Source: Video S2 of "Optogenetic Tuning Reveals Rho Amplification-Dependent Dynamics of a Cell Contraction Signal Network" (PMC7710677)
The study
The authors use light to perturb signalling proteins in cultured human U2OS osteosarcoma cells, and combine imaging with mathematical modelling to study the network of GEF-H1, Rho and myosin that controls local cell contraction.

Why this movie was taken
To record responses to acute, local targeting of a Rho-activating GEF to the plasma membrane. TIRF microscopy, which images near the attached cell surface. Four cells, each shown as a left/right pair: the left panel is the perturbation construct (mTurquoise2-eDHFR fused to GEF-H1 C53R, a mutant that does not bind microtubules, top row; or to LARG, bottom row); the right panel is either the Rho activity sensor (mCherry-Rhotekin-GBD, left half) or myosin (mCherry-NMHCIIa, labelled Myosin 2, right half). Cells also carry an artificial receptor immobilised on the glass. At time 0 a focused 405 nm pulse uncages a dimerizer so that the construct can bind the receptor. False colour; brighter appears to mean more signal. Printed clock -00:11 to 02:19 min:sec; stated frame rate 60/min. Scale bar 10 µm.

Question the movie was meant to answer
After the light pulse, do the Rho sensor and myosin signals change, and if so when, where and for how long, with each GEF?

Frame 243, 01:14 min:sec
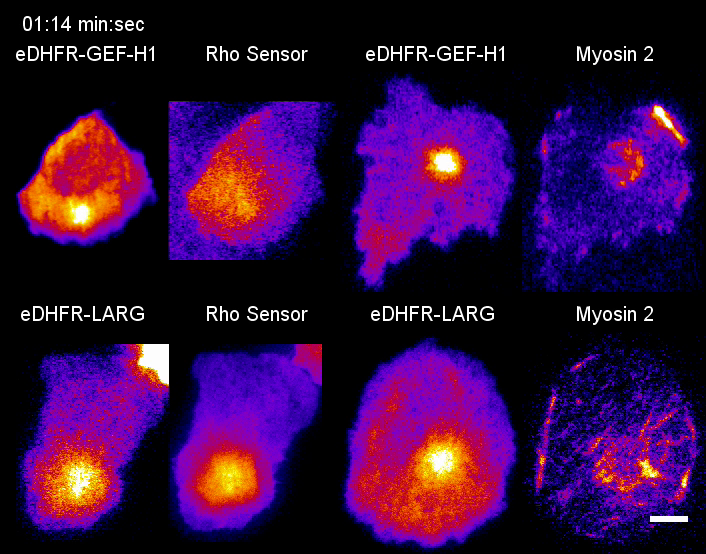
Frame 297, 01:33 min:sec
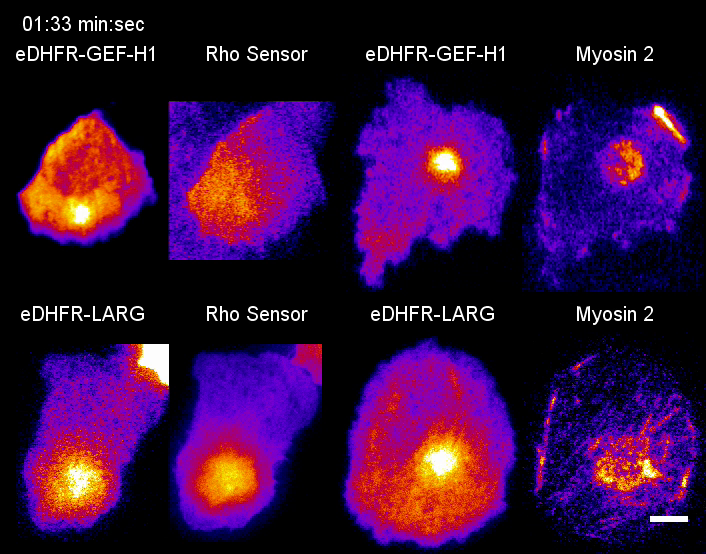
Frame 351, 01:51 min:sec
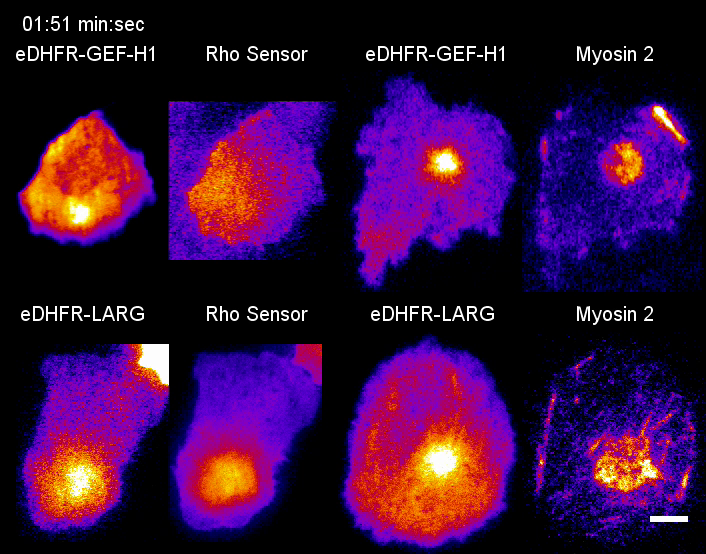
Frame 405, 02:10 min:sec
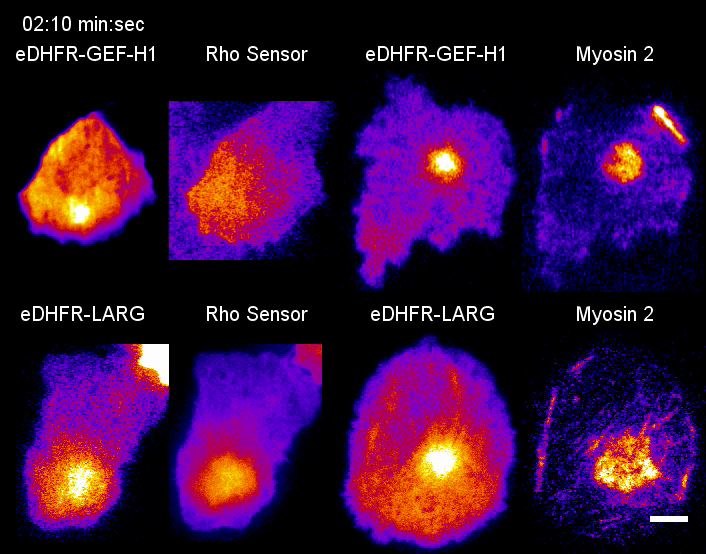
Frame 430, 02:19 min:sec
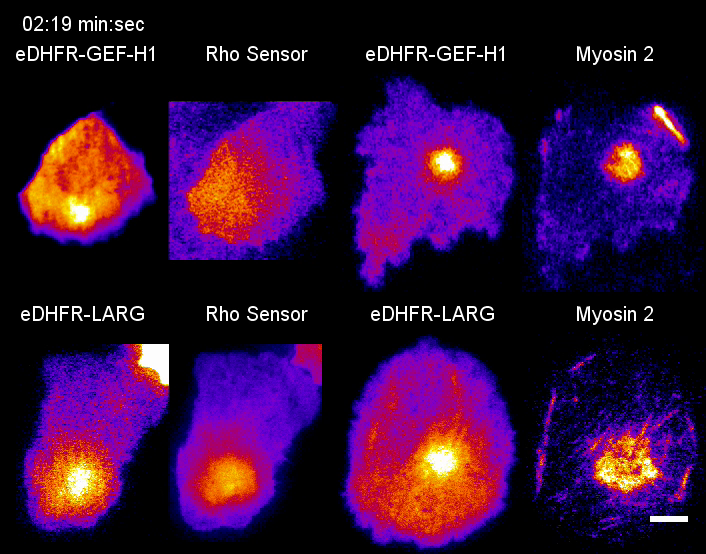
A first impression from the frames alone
Myosin keeps growing after the Rho patch has disappeared, as if it integrates a brief Rho pulse. Myosin over GEF-H1 continues to gain to 2:19 although the partner cell has little local Rho contrast from about 1:14. Growth with no clear deceleration is more surprising than mere persistence, since simple ROCK-dependent assembly should slow when its input falls. Inference: slow dephosphorylation, cooperative filament stacking, formin-built actin that keeps capturing myosin, or Rho below sensor detection. Myosin starts at a similar time in the LARG cell, so early Rho may set the programme.

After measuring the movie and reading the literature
Myosin outlasting Rho: a comparison across different cells
Myosin does keep building up at the light-activated spot to the end of the movie, but the Rho signal that vanishes was filmed in a different cell; the published averages show Rho falling only by about a third, and in the one cell filmed with both, myosin had always stopped rising by the time Rho was gone.

The claim needs one test: Rho and myosin recorded in the same cell after GEF tethering. That test does not exist here. Each time course is one cell, and the two are different cells.

Seen. In the GEF-H1 Rho cell (1 of 1) the local patch peaks at 19 s, is down to a quarter at 73 s and is indistinguishable from its surroundings by about 90-105 s, later than the 1:14 claimed. GEF stays tethered. In the other GEF-H1 cell (1 of 1) patch myosin climbs from 19 to 168 units with the rest of the cell flat. Growth does not slow in the core (0.98 of its earlier rate), but over the whole patch it falls to 0.35 and the rim nearly stops.

Untested: what Rho did in the myosin cell. I infer it partly persisted, about 65%. Published means (n at least 20) show Rho near 65% at 140 s while myosin rises, though the error band reaches about 30%, so strongly decaying cells may not be rare. The paired cells differ in displayed GEF range more than tenfold (camera settings unstated) and in recruitment rate. An integrator given the vanished patch predicts a late slope of 0.14 against 1.15 observed; given Rho that stays up it predicts 1.04-1.14. The authors' own myosin equation makes late myosin fall when given the vanished patch.

Results against this reading: for the whole patch the partner's raw Rho fits as well or slightly better (0.9967 against 0.9959), the core outgrows every model tried, and LARG Rho overpredicts LARG myosin. Rival lagged integration therefore keeps about 22%.

The nearest same-cell check is Video S3. Myosin peaked after Rho fell below half in 36 of 44 ROI-pulses, below a quarter in 9 of 44, and below a tenth in 0 of 44; it was lower 60 s after the quarter mark in 44 of 44. So myosin lags, but in this cell it did not grow once Rho had gone. This is one cell, two spontaneous pulses, no tethered GEF.

A milder version of the first reader's idea is already the authors' model: Rho drives myosin, and a slow separate step, about 0.005 per second, removes it. Fig 2D shows that model against the data, so the finding is in the source paper.

What is left is the core-rim split in one myosin cell. Rho retreat to the GEF-rich core, inward contraction and self-sustaining assembly could each give it; optical flow could not separate them. Dual-colour Rho and myosin imaging after tethering, with ROCK inhibition after the Rho peak, would settle it.

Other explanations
1. Lagged integration with Rho in the myosin cell decaying like its partner's (about 22%). FOR: whole-patch growth slows to 0.35 and raw partner Rho fits with a 15 s delay; mmc4 shows a real lag, myosin peaking a median 9-13.5 s after Rho falls below half. AGAINST: core late slope 1.83 against 0.30 (contrast) or 0.86 (raw) predicted; Eq. 3 with published constants gives a ratio of only 0.15-0.19 even with raw Rho.

2. Autonomous growth after Rho loss: cooperative stacking, formin-built actin, ROCK outlasting Rho (about 7%). FOR: core growth does not slow (0.98), n = 1 cell. AGAINST: 0 of 44 ROI-pulses in mmc4; in fibroblasts, actin and myosin return to baseline after LARG recruitment ends. No inhibitor or release test exists.

3. Inward concentration of existing myosin causing the core growth (a possible contributor, compatible with the others; about 20%). FOR: outer annuli plateau while the core rises. AGAINST: the whole-patch total still rises; optical flow read -0.049, -0.159, +0.023 and -0.004 px/s at 60, 80, 100 and 120 s. A positive control with imposed inward motion of 0.05, 0.1 and 0.2 px/s returned -0.114, -0.148 and -0.139: it detects direction but not size, so the near-zero readings at 100-120 s speak weakly against it.

4. Display, bleaching, focus or clipping artefact (about 3%). AGAINST: flat rest of cell, little clipping. Haze does alter the Rho cell's raw signal.

The rest (about 3%) is unassigned.

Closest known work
PMC7710677 (source; opened): nearest. Same cells and same effect, as means and as a model; differs in that mean Rho stays raised. Left as new: only the core-edge difference in one myosin cell.

PMC13646499 (opened, passages): same painting method. ROCK1's PHC1 domain responds only transiently to GEF-H1 C53R; tethered ROCK1 recruits myosin, followed to 6 min; restates the roughly 40 s myosin lag. No joint Rho and myosin imaging after a GEF pulse in the passages read.

PMC5477492 (opened, passages): LARG recruitment in fibroblasts; myosin accumulates over 15 min and returns to baseline afterwards. Different cell type and a longer, reversible input.

PMC11966648 (not opened; abstract opening only): analysis of the Rho-GEF-H1-myosin model.

Graessl et al. 2017 was not found in the searches; known here only through the papers above.

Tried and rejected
Duplicate frames, bleaching and clipping as the cause of myosin growth. Haze or focus: changes raw Rho but not the loss of local contrast.

First mmc4 analysis used 96 overlapping ROI-pulses, replaced by 44 non-overlapping ones at three thresholds. At the 25% threshold myosin peaked later in 9 of 44 (by at most 21 s); at 50%, 36 of 44; at 10%, 0 of 44. At 50%, myosin was higher 60 s later in 2 of 44.

Optical flow: sign detected but size not calibrated, so not used as evidence of inward motion.

Integrator fits scanned many delays and decays, so R2 is weak evidence; the argument rests on late slopes. The 'published-mean-like' trace is drawn by eye from Fig 2D, not digitised. Eq. 3 was run on colour-table Rho shapes with assumed amplitudes and no delay, so only slope ratios count.

